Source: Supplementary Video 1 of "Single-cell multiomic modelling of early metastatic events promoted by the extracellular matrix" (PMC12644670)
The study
The authors grow organoids from primary tumours of patients with metastatic colon cancer in two gels, a commercial basement membrane extract (BME, such as Matrigel or Cultrex) and a matrix made from decellularised human colorectal tissue (pdECM). They compare organoid shape, cell behaviour, gene expression and chromatin between the two.

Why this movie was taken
It is the live recording of organoids in BME, the conventional gel; a separate movie shows organoids in pdECM. Organoids were first grown in BME for 7 days, then dissociated and re-embedded; the day of culture at which this recording starts is not stated. It is a single-panel, greyscale transmitted-light (phase/optical) view with no fluorescent marker. Organoids lie at different depths in the gel, so some are out of focus. The printed clock runs from 00:00:00 to 24:00:00 over 289 frames, which works out at about 5 min per frame. No scale bar is visible in the frames supplied.

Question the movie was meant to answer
How do the organoids and their cells behave over 24 h in BME, in shape, size, outline and movement?

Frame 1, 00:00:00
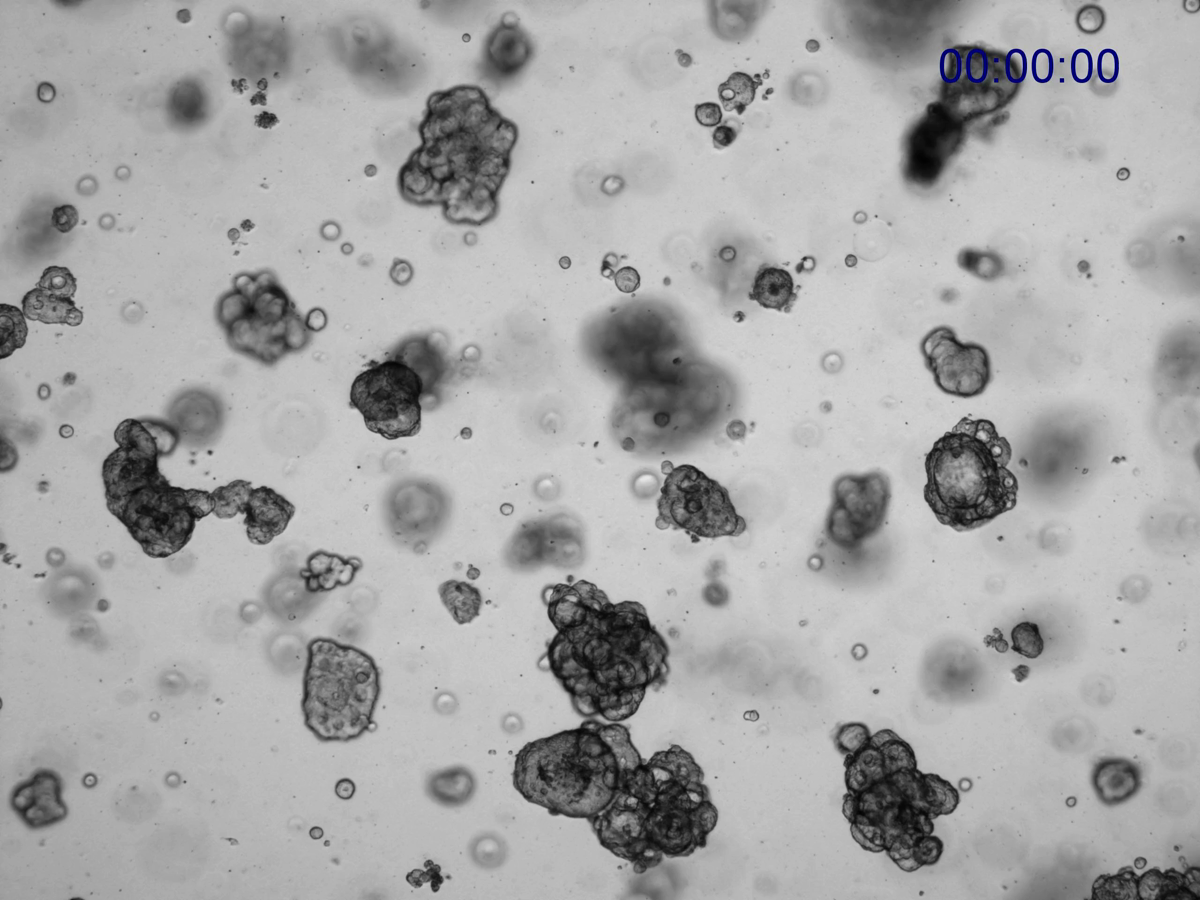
These are colon cancer epithelial cells from patients with metastatic disease, growing as organoids in a soft, laminin-rich gel. In other epithelial organoids, integrins grip the surrounding laminin and collagen IV, cadherin junctions and cortical actomyosin hold the cells together, and ion and fluid transport can inflate a lumen. Outline therefore reflects a balance between division, cell-cell tension, lumen pressure and gel resistance. The recording asks how that balance plays out over a day in BME, and whether cells stay within their organoid or move and rearrange.

The population starts out very mixed. Many organoids are already large and multicellular, so they either regrew after re-embedding or were seeded as incompletely dissociated fragments. Several are clusters of rounded lobes, suggesting many semi-independent growth units or small cysts that have not merged into one smooth epithelium. Others have smoother, continuous outlines, and one has a pale centre inside a darker wall, probably a lumen. Some neighbours already touch, including a large smooth body against a lobed cluster and a chain of joined clumps. Small round bodies, probably single cells or tiny spheres, lie between them, alongside granular fragments that are probably dead cells. No organoid in focus shows obvious invasive strands. A still frame cannot show growth or movement.

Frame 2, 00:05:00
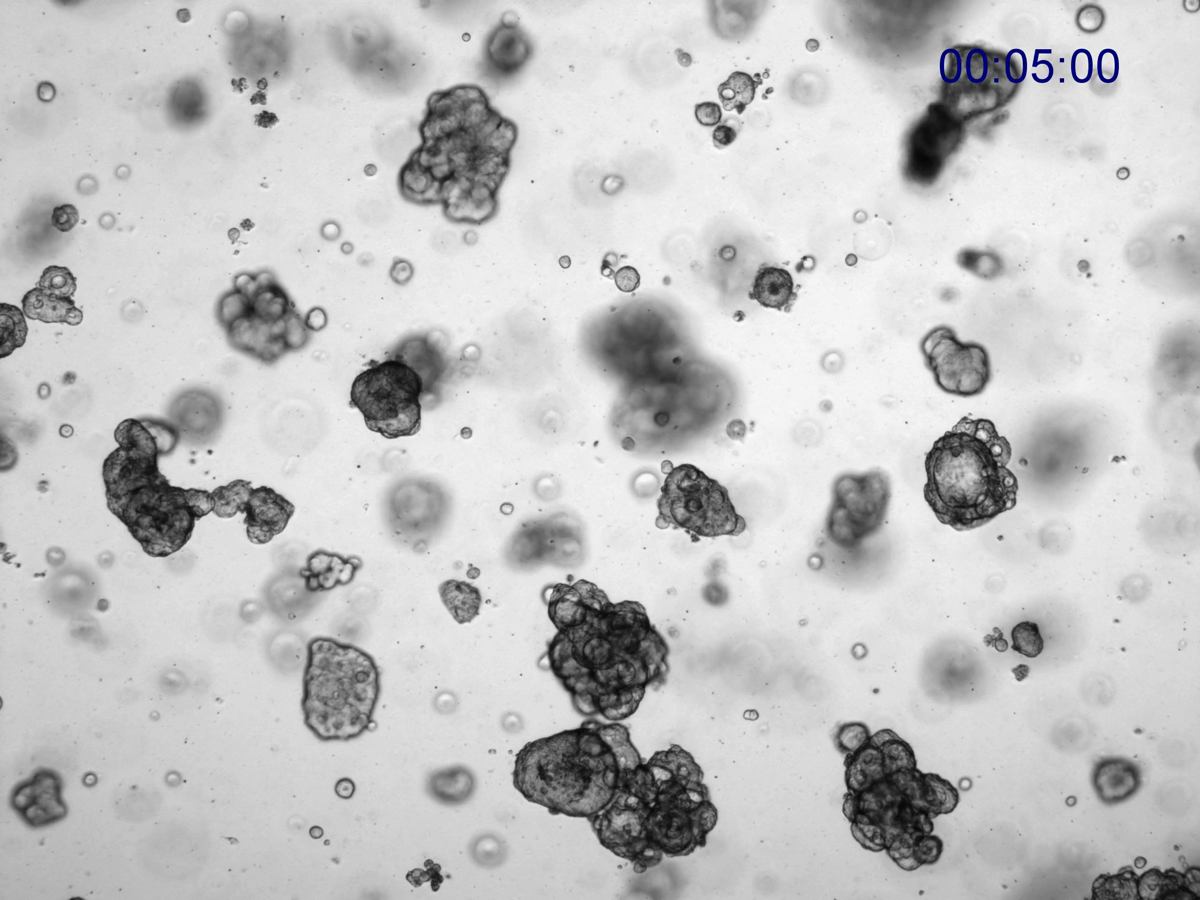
The organoids hold their form over these five minutes: the lobed clusters keep the same lobes, the smooth bodies keep their outlines, and the touching neighbours neither merge nor separate. The organoid with the pale centre has neither swollen nor collapsed, so if that centre is a lumen, its fluid volume is steady on this timescale. The small round bodies between organoids also stay in place, which suggests that the gel holds them and that none is migrating quickly. The whole field is brighter, gel included, so the paler organoids reflect illumination rather than thinning or clearing of the cells.

This stillness is expected. In other epithelial cultures, division cycles take many hours to days, and rearrangement of a cohesive cluster usually takes tens of minutes to hours. It therefore says little about whether these cells are growing or motile, but gives a stable baseline against which slower changes can be judged.

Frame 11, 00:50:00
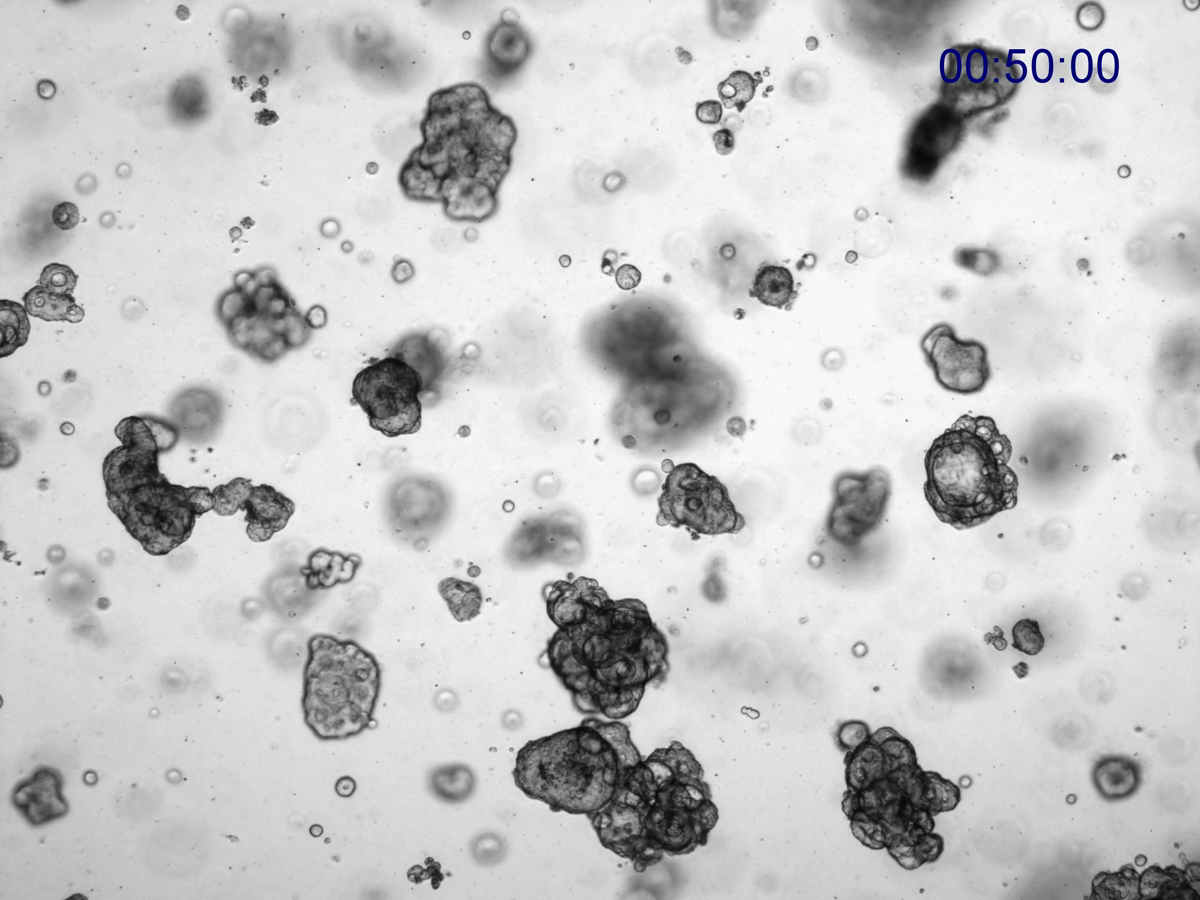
The cells are beginning to reshape some of the smaller organoids, while the large ones keep their overall form. In the small group near the top, the largest body holds a bright cavity that widens by roughly half in area. Ion-driven fluid entry into a lumen is a likely cause, although a vacuole could look similar. The dark mottled body in the same group changes shape, so its cells shift while staying together. A compact lobed organoid near the pale-centred one loses some internal creases, which slight rotation or a focus change could also explain.

A free two-part body below the large clusters tilts, lengthens almost on the spot and narrows at its waist. This could be a dividing cell, a turning pair or a cell changing shape; it is not clear evidence of migration.

The pale-centred organoid keeps its diameter to within a few per cent. Touching neighbours remain distinct, and no cells visibly stream into the gel. The changes are local rearrangements and cavity filling rather than measurable growth of whole organoids.

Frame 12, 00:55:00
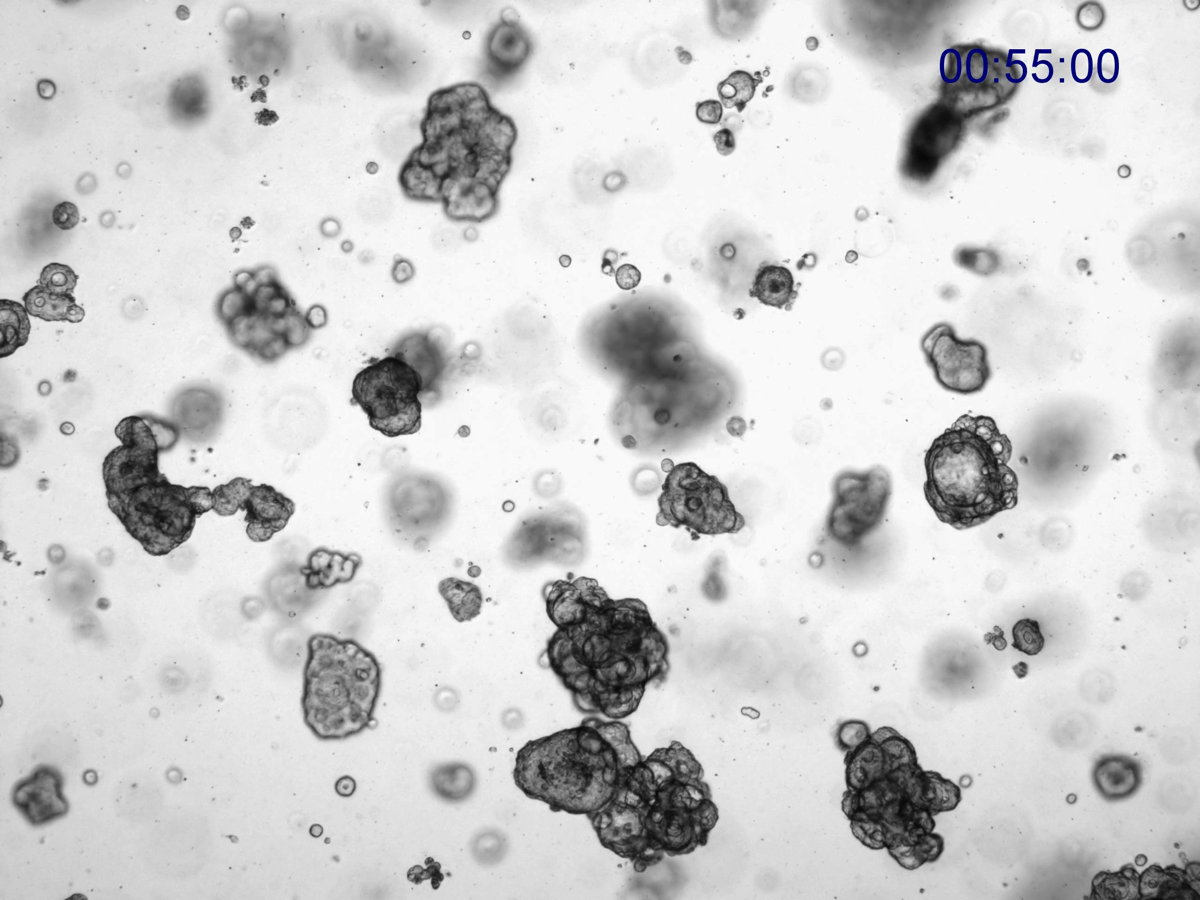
The organoids do not visibly reshape over these five minutes. The joined clumps stay linked through the same narrow bridge, with no sign that tension is drawing them together or that the link is failing, although a still link cannot show whether junctions hold it or the clumps are simply packed side by side in the gel. The smooth, paler organoid below them keeps its outline and its rounded internal profiles, and the small pale beaded cluster between them keeps its lobes. The field is brighter again, so the slightly paler organoids are not evidence of thinning or lumen filling.

This pause fits the slow reshaping seen in small organoids over the previous 45 minutes: if cells were shifting against one another, each step is probably too small to resolve in five minutes. The free two-part body is the exception. Its narrow waist partly fills in, so the constriction is already relaxing. That weakens division by pinching in two and favours a cell, or an adhering pair, changing shape within minutes.

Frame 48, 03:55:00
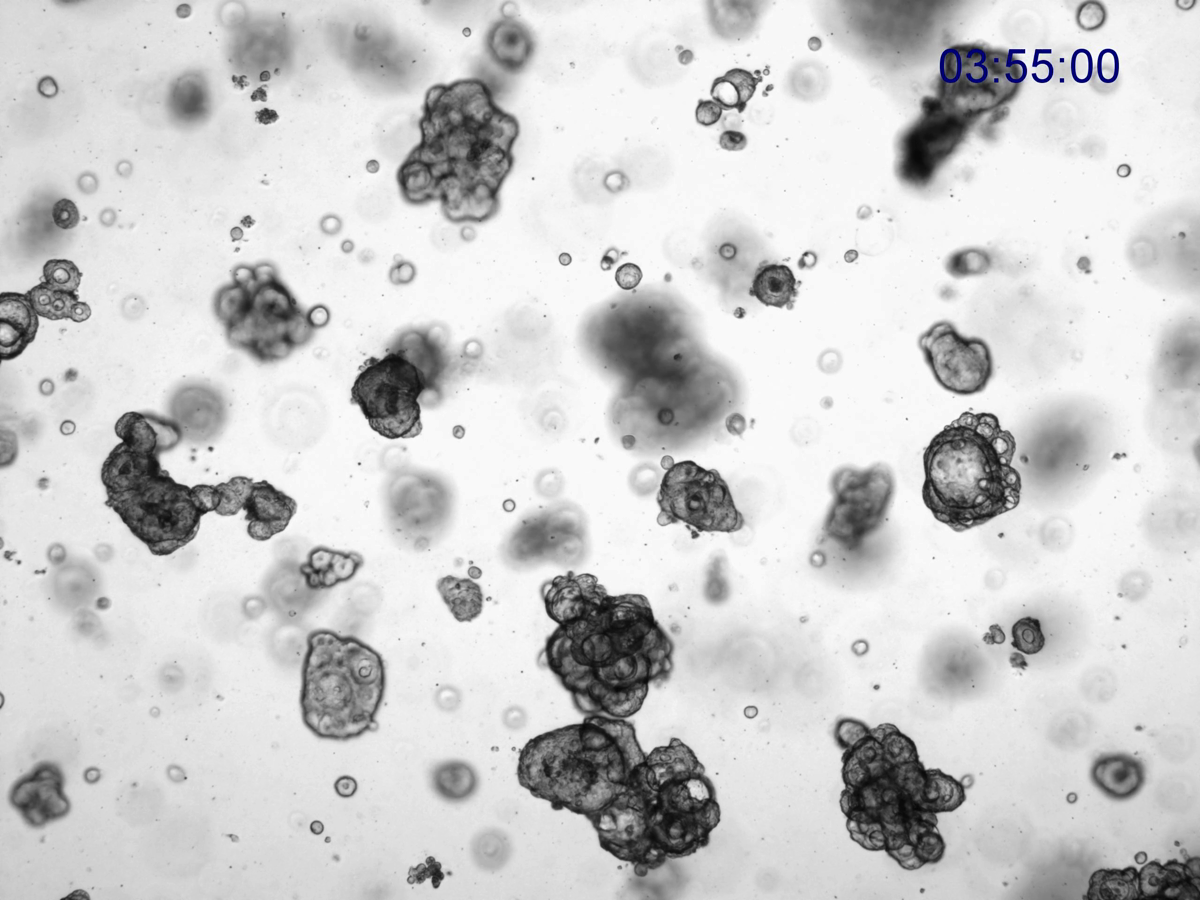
The cells are opening lumens in several organoids, and the larger organoids have begun to grow. In the small group near the top, the bright cavity becomes nearly four times larger in area and fills one end of its organoid. In the lobed cluster touching the large smooth body, one lobe develops a clear cavity from a small pale spot. Small rounded bodies at the left edge and a small organoid near the lower right also gain clear interiors. Ion transport drawing in water is a likely cause; vacuoles could look similar.

The smooth pale organoid and the two-lobed organoid above the pale-centred one each cover about a tenth more area than at 00:55, while dead fragments in the gel do not enlarge. The two-lobed organoid keeps its notch throughout, so it grows without rounding up. Division, fluid entry and spreading could all contribute; cells cannot be counted here.

The free two-part body rounds into one small sphere within about 40 minutes and remains so. This argues against completed division into two separating cells and favours a cell changing shape, or a pair turning end-on. No cells visibly invade the gel.

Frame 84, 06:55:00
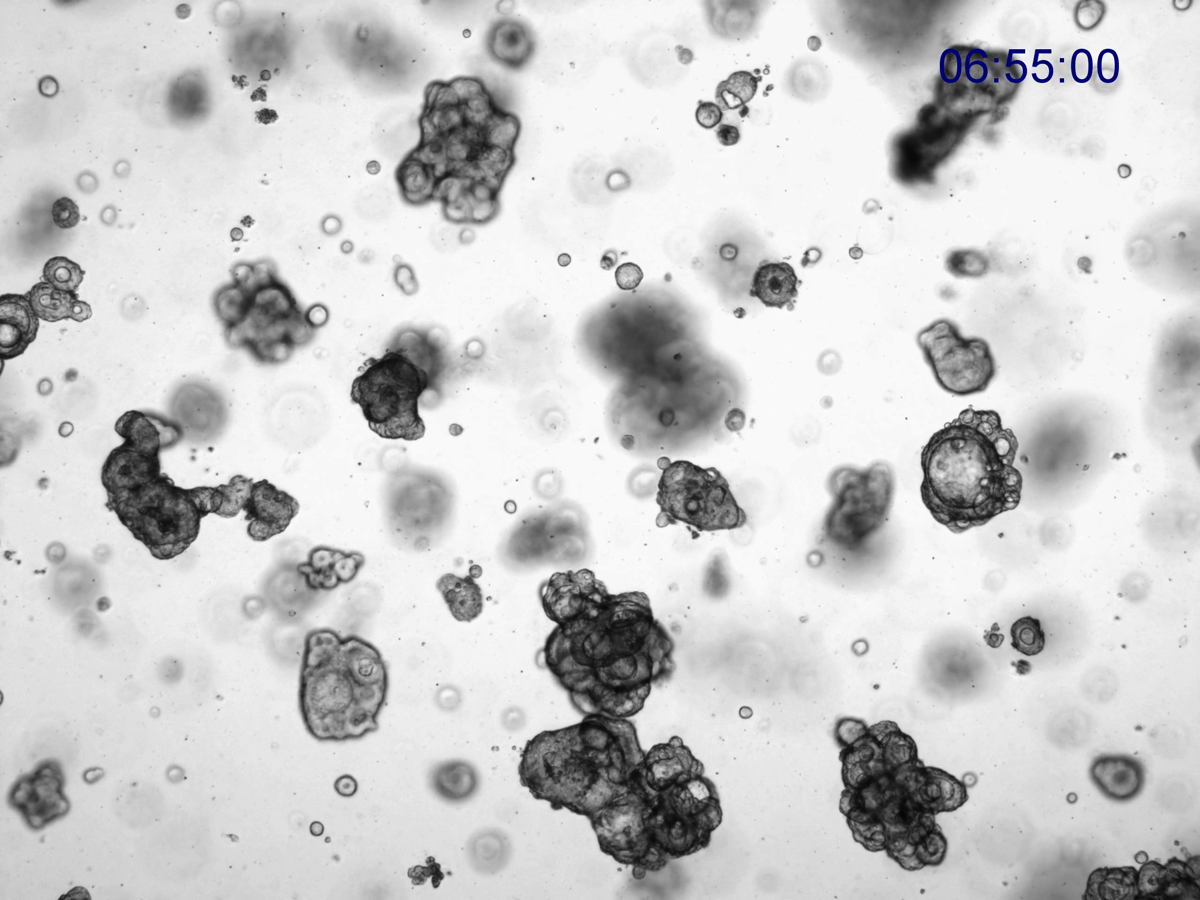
The organoid holding the swollen cavity in the small top group suddenly loses it. The cavity enlarges slightly further until only a thin wall closes its outer side, then falls to about a tenth of its area between 06:35 and 06:40, as that end of the organoid draws back from a neighbouring fragment. Rupture of an overfilled lumen, perhaps with contraction of its wall, best fits a collapse within five minutes; a burst vacuole is possible. Neighbouring bodies do not change at that moment, so a focus shift is unlikely. By 06:55 a small angular cavity is reopening.

Cavities elsewhere behave independently. Clear vesicles in the lobes on the rim of the pale-centred organoid enlarge while its pale centre keeps its diameter. The two-lobed organoid above it keeps its notch and continues to grow, as does the smooth pale organoid, each now nearly a fifth larger in area than at 00:55.

A free body between the upper and left lobed clusters, already showing two overlapping parts, becomes elongated with the parts end to end. A cell pair turning side-on fits this; division is not excluded. No organoid visibly sends cells into the gel.

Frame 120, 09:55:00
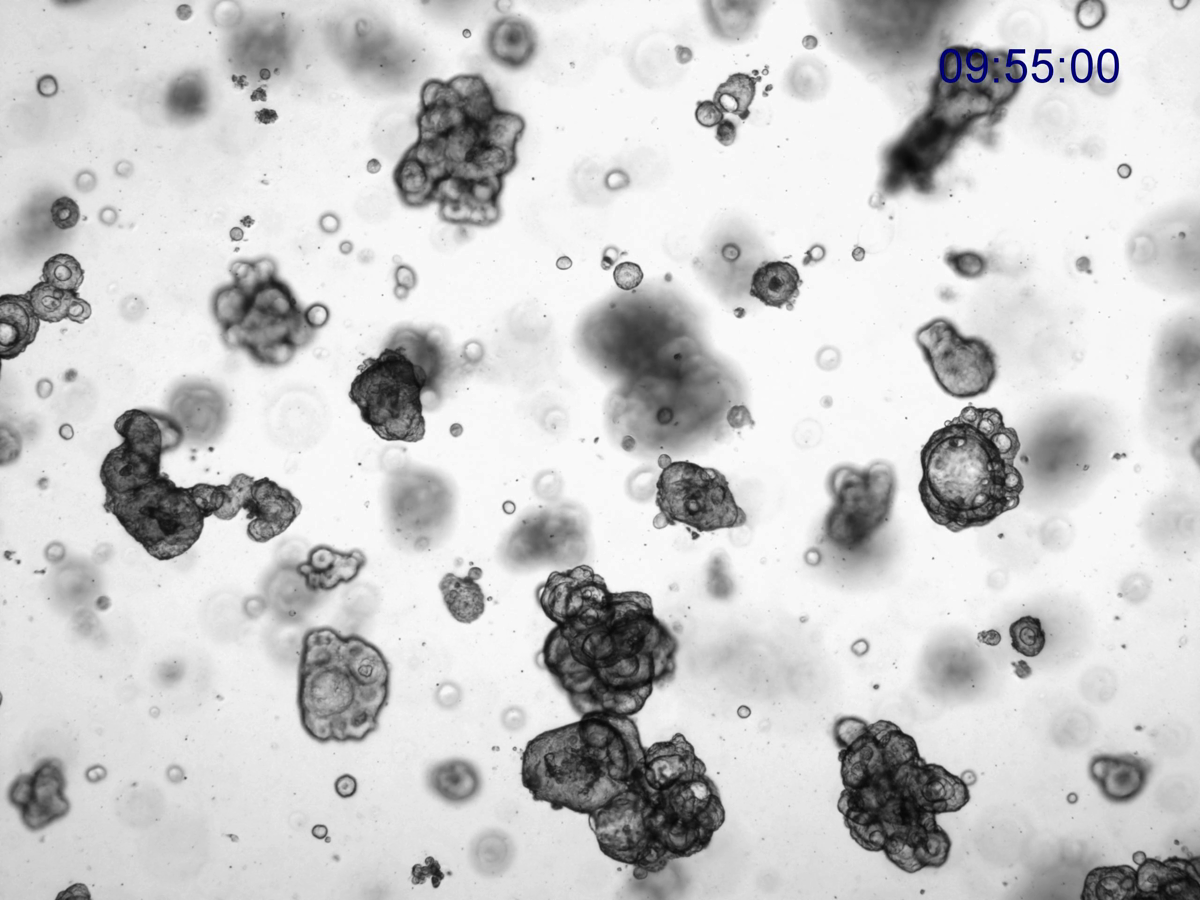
The cells keep reshaping organoids that are also growing. The two-lobed and smooth pale organoids are now more than a quarter larger in area than at 00:55, and the large lobed clusters about a sixth. In the small top group, the collapsed organoid closes around a rounded cavity that slowly refills, but stays far smaller than before it collapsed. This supports a resealed lumen. The dark mottled body rises toward the neighbouring sphere and meets it, so separate bodies are converging, by adhesion, motility or pull through the gel.

In the lobed cluster touching the large smooth body, the bright cavity persists but shrinks gradually, unlike that sudden collapse. Slow leakage or wall contraction could explain it. The two-lobed organoid's notch becomes shallower and its outline more pear-shaped, while the small beaded cluster flattens on one side.

A small round body beside the large blurred organoid pushes out a lobe toward an adjacent fragment, which could be a bleb or a protrusion. From about 08:55 the dark organoid at the upper right extends a blunt process and nearly reaches a small free body that has itself drawn closer. Poor focus leaves open whether this is active migration.

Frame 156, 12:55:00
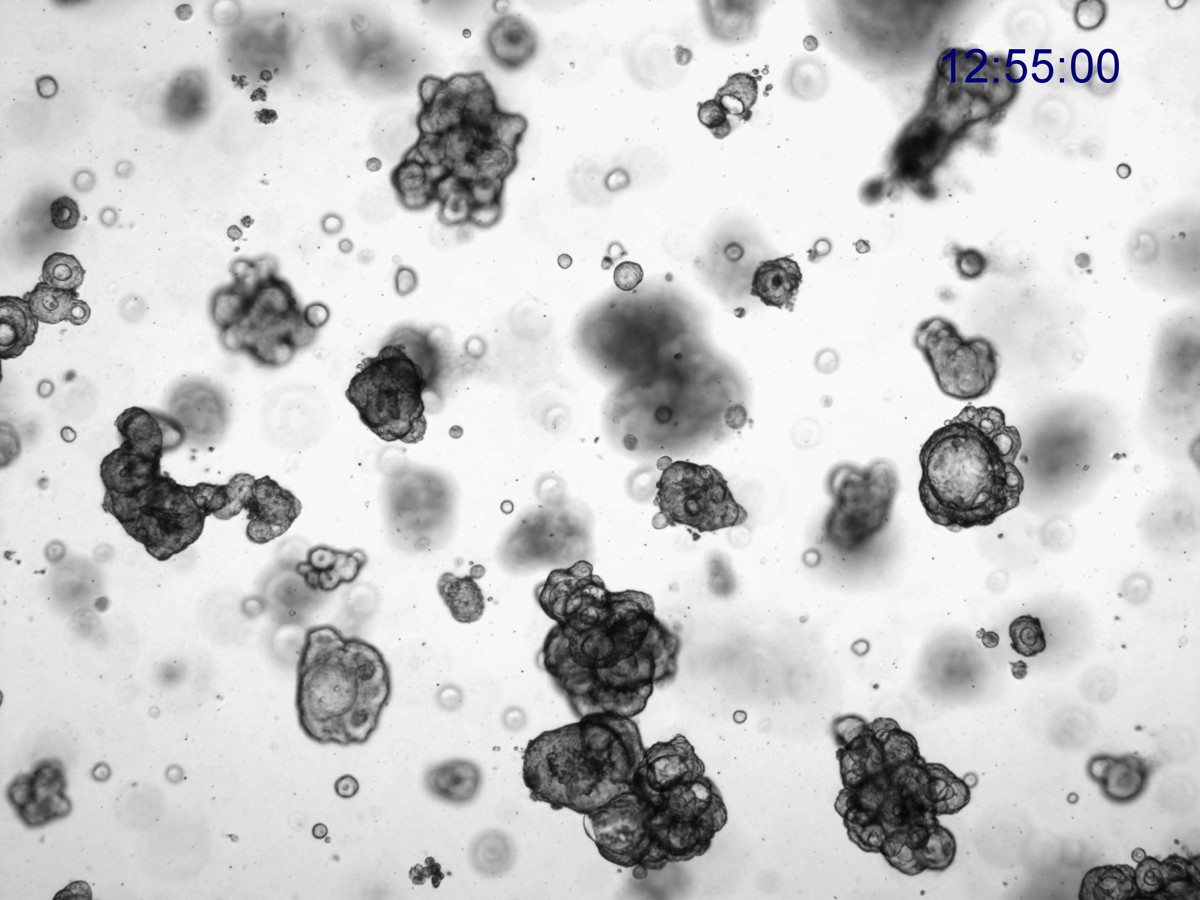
The cells of the dark upper-right organoid now form a bud. Its blunt process reaches past the small free body and by about 10:55 has rounded into a knob on a narrow neck, staying close to its parent. The free body reappears beside the neck afterwards, so the knob came from the organoid rather than from a captured neighbour. A second bulge on the same flank forms and is drawn back by 12:55, which supports active protrusion and retraction. Poor focus leaves open whether the bud is living, extruded or dying; it is not clear invasion.

In the small top group, the dark mottled body slides partly over or under the neighbouring sphere, so their outlines overlap. Adhering bodies may be coming together, though different depths could mimic joining. The cavity beside them stays open and enlarges modestly.

The two-lobed organoid's notch deepens again while it keeps growing, and the beaded cluster becomes rounded and lobed. Such reversals fit fluctuating tension between adhering cells; rotation may contribute. The free two-part body between the upper and left lobed clusters now looks like a single oval, weakening the earlier suggestion of division.

